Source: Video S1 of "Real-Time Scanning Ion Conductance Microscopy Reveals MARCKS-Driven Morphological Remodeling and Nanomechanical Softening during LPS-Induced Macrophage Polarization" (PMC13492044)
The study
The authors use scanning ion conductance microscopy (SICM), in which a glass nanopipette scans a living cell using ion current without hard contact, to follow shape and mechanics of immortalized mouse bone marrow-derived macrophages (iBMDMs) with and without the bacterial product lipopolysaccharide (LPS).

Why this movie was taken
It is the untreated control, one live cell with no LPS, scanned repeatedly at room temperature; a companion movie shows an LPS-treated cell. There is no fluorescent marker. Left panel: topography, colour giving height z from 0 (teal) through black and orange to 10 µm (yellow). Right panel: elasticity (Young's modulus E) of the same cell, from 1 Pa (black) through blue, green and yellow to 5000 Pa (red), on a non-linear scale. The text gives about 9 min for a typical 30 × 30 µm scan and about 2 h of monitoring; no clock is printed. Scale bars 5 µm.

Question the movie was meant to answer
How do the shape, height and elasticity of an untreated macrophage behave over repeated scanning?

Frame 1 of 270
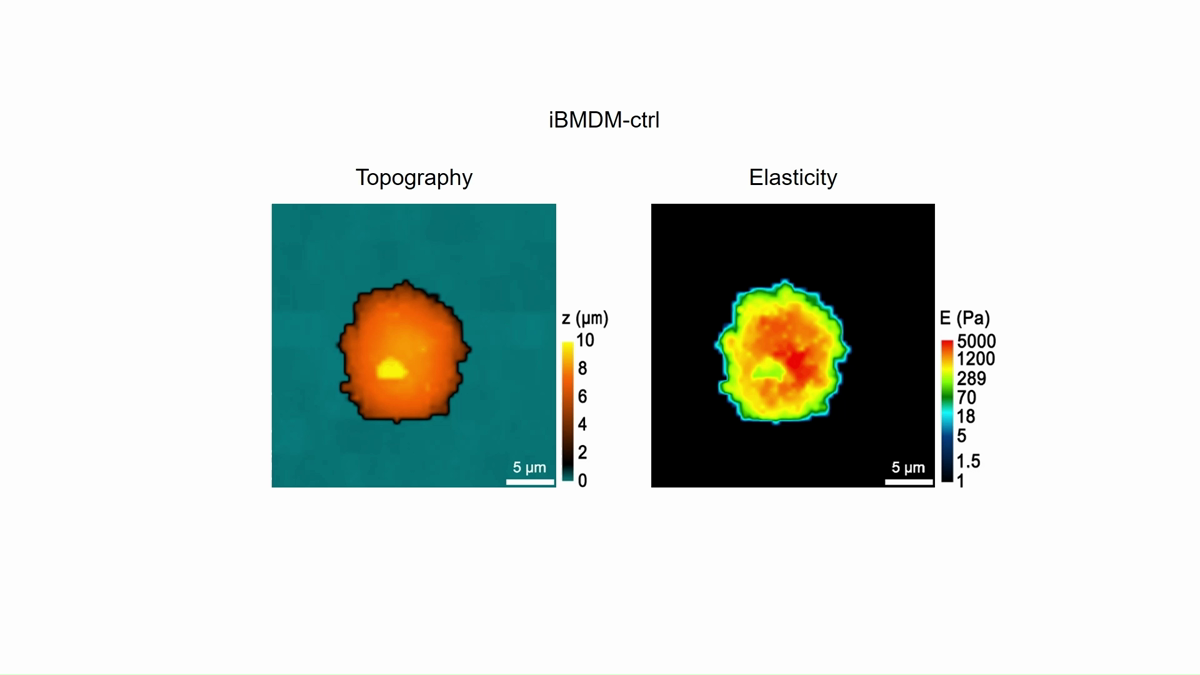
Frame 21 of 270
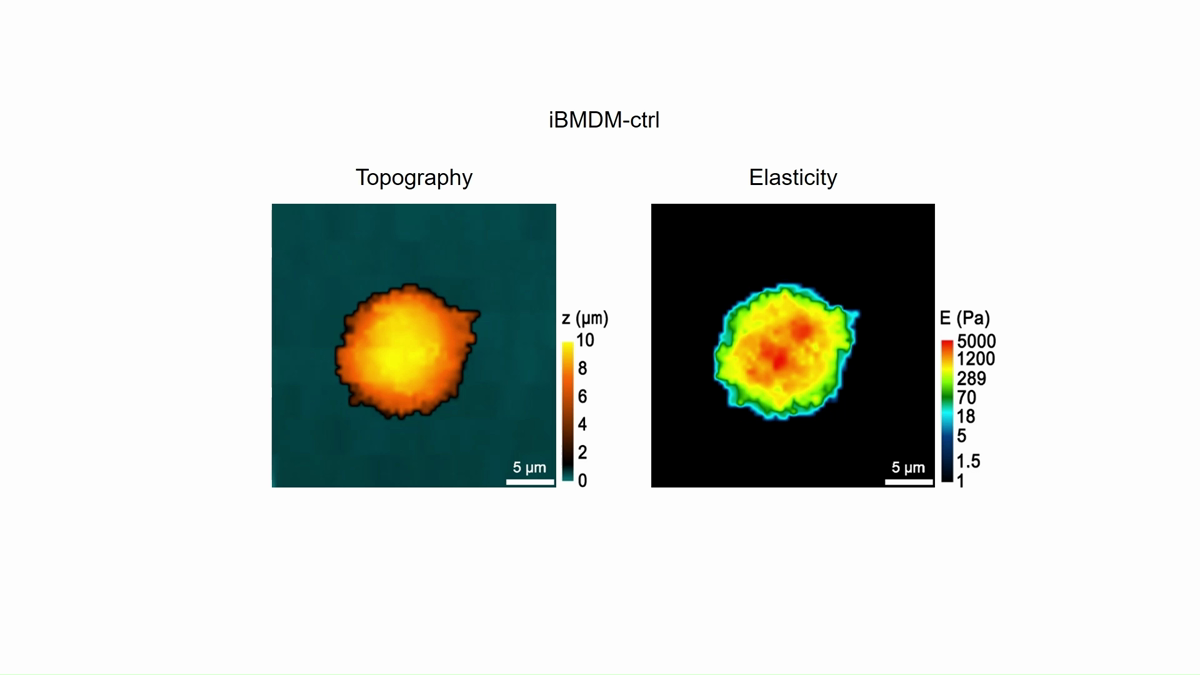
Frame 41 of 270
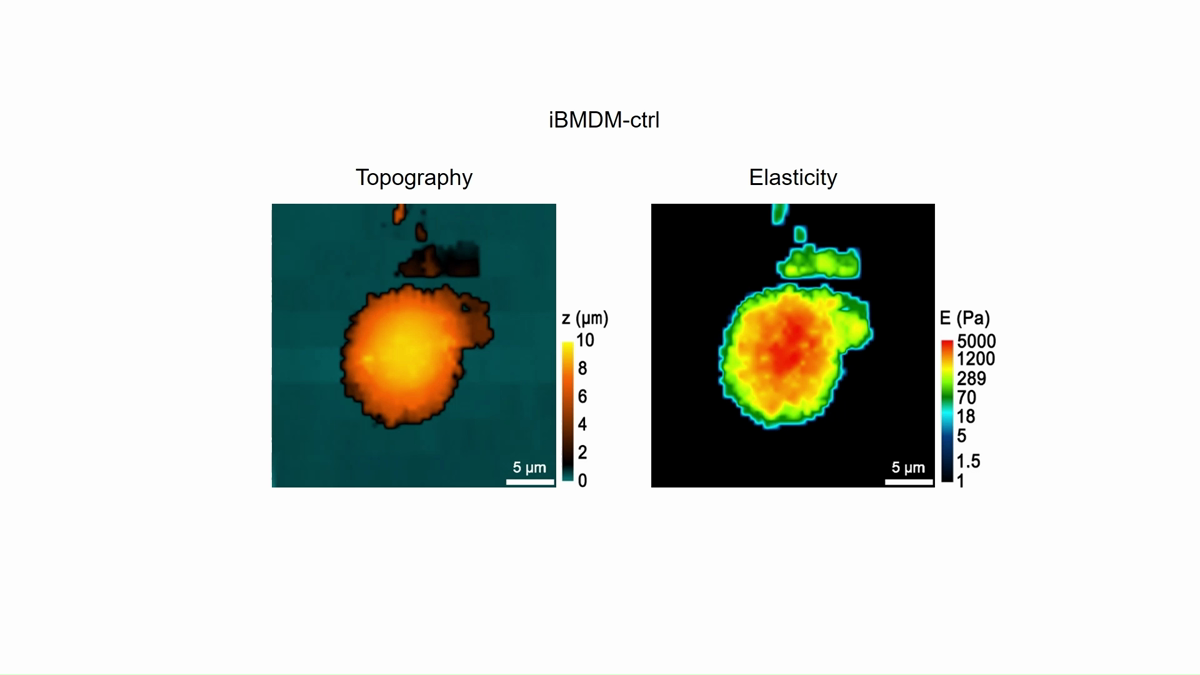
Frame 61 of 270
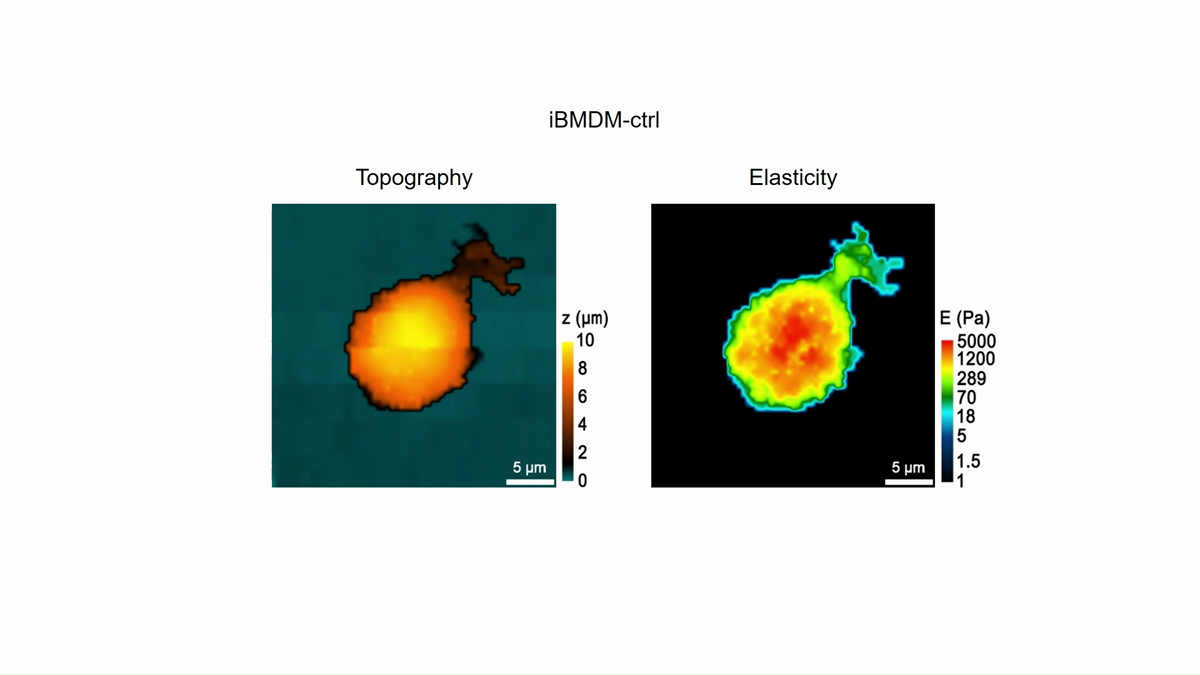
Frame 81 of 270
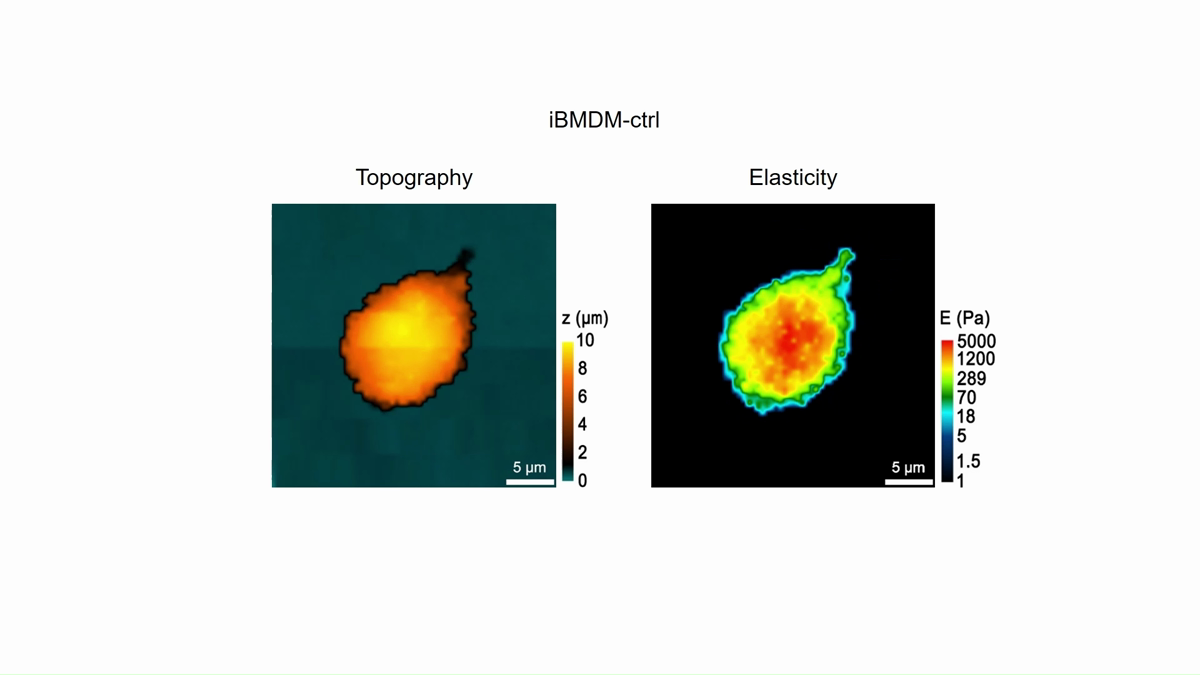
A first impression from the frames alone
A tall, soft knob appears only in the three scans where the body is lowest. Seen: in frames 1, 101 and 256 a patch about 2-3 µm wide reaches 9-10 µm and is softer than the stiff core, while the rest of the body is lower than in other scans. The knob is near the middle in frames 1 and 101 and at the base of the new protrusion in frame 256. Inference: the body could lower and spend part of its internal pressure on a local bleb where the cortex is weak, or a ruffle could rise from a relaxed surface. Established: blebs are pressure-driven bulges with little cortex at first, so softness fits. The match between tall knob and low body is more specific than random blebbing, but there are only three cases, and a knob is harder to see on a dome already near the top of the scale.

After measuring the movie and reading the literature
Soft bumps on a macrophage's lowest domes
In three of 14 height-and-stiffness scans of one untreated macrophage a soft bump 2-3 µm wide stands out, and these three scans have the lowest dome tops, but the bumps could be brief blebs or ruffles or a scanning artefact, and no link between a low dome and a bump is established.

The tests that would decide the cause, approach curves, unclipped height and faster scans, cannot be run on this movie. Everything below is one untreated cell in 14 scans and one LPS-treated cell in 14.

In 3 of 14 scans (frames 1, 101, 256) a patch 2-3 µm wide stands at least 1.45-1.8 µm above its surroundings and is about 2.5-3.5 times softer. Its top meets the end of the colour scale.

These scans also have the three lowest dome tops, after correcting for a varying glass level and masking the same area in every scan: 7.75-8.10 µm against 8.47-9.28 in the other 11. The statement holds only for the dome top. By median height scans 3 and 9 are lower than scans 1 and 14.

Could knobs be hidden on tall domes? In height, yes: central test knobs were missed in eight of the other 11 scans. Elasticity has no such ceiling, and test patches near the centre were nearly always found; toward the edge elasticity is weak but height works. With both, large tall soft patches occur only in the three scans. Smaller raised patches occur on taller bodies in several scans, so a wider wording fails.

A causal link is not shown. A knob holds about 8-10 µm³, against about 100 µm³ lost by the dome (inference), though pressure could fall without that transfer. Scan 14 has ordinary volume, and stiffness in the three scans is ordinary. In the LPS cell, knob scans 2 and 6 have the lowest dome tops of the six early scans by one measure, scan 6 by only 0.2 µm, but not by another; eight later, lower scans have raised patches with little softening.

What the knobs are also stays open. Brief blebs or ruffles fit their size, softness and disappearance. But the cell surface jumps at scan-block rows where glass does not, and two knobs lie almost wholly in one presumed block: joint p=0.026, no single knob significant, p=0.089 with LPS patches. A short bulge or a block-long false trigger would both do this.

The paper describes minimal change in controls and shows similar patches without comment in Fig. S4. Its Fig. 1B-D could not be opened. The nearest opened report is SICM blebs of about 2.6 µm on drug-treated cells. Estimate: ordinary transient bulges about 60%, acquisition artefact 30%, true coupling about 8%, display 2%.

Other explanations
1) Approach or trigger artefact limited to a scan block, about 30%. Decisive test (approach curves) cannot be run. For: a false early trigger could look tall and soft, since E comes from the 1% to 2% height difference; hopping mode is prone to DC drift; stiffness maps are hard to separate from drift. Row steps at 107, 143 and 178 px suggest 8 block rows; column steps show no clear grid. At those rows the cell steps by up to 0.55 µm (once 1.03) in this movie while glass steps are at most 0.12 µm. Containment of knobs in one block: 0.98, 0.88, 0.97; singly p=0.13, 0.39, 0.11; jointly p=0.026; p=0.089 with three LPS patches, of which one (LPS scan 8, 0.42) goes against. A rectangular plateau is seen on an LPS cell in Fig. S4. Against: rounded flanks, only part of the block raised; a real brief bulge would be clipped the same way.
2) Body lowers and spends pressure on a bleb (first reader), about 8%. For: 3 of 3 knob scans have the lowest dome tops; LPS scans 2 and 6 weakly agree by one measure. Against: median height does not agree; a knob is about 8-10 µm³ while a 0.8-1 µm drop over about 140 µm² is about 100 µm³ (inference; it rules out volume transfer, not a pressure drop); scan 14 has ordinary volume, 1004 µm³ against 931-1098; stiffness is not unusual (908, 818, 794 Pa against 629-1109); no order of events.
3) Colour rescaling by the knob's maximum, about 2%: other scans clip at 10 µm and some stop at 9.4.
4) Exclusivity due only to height saturation: unlikely for large soft knobs in the central dome; open for bulges of normal stiffness there.

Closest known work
Nearest: PMC13087940 (opened, passages): SICM review with blebs of 2.6 ± 0.5 µm on cisplatin-treated A549 cells and dynamic dorsal ruffles; same method and size, but apoptotic or stimulated cells. Left as new: an instance on an untreated iBMDM with paired stiffness, and an unproven association with low dome top. PMC7961864 (opened, passages): ruffles on living osteoblasts, undersampled in time by SICM; 0.1-0.3 µm high. PMC5166566 (opened, passages): sudden blebbing can lower intracellular pressure in SICM approaches; closest to the pressure idea, but under pipette stress. PMC5709380 (opened, passages): bleb growth, pressure threshold; optical, K562. PMC10887070 (opened, passages): same three-setpoint protocol, THP-1; no bleb or ruffle in passages read. PMC3522950 (opened, passages): drift in hopping mode. PMC8316521 (opened; no bleb, ruffle or macrophage hit).

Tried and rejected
Colour autoscaling (rejected). Glass offset as the whole cause of the low look (about 0.36 µm in scan 1 and 0.1 µm in scan 6 only). Saturation as the whole cause of exclusivity (unlikely for large soft knobs in the central dome; the elasticity test is weak at 0.8 R, 1-4/8). General softening in low scans (none). Block containment as proof of artefact (suggestive only). Crashed scripts were rerun (17 as 23; end of 34 as 38).

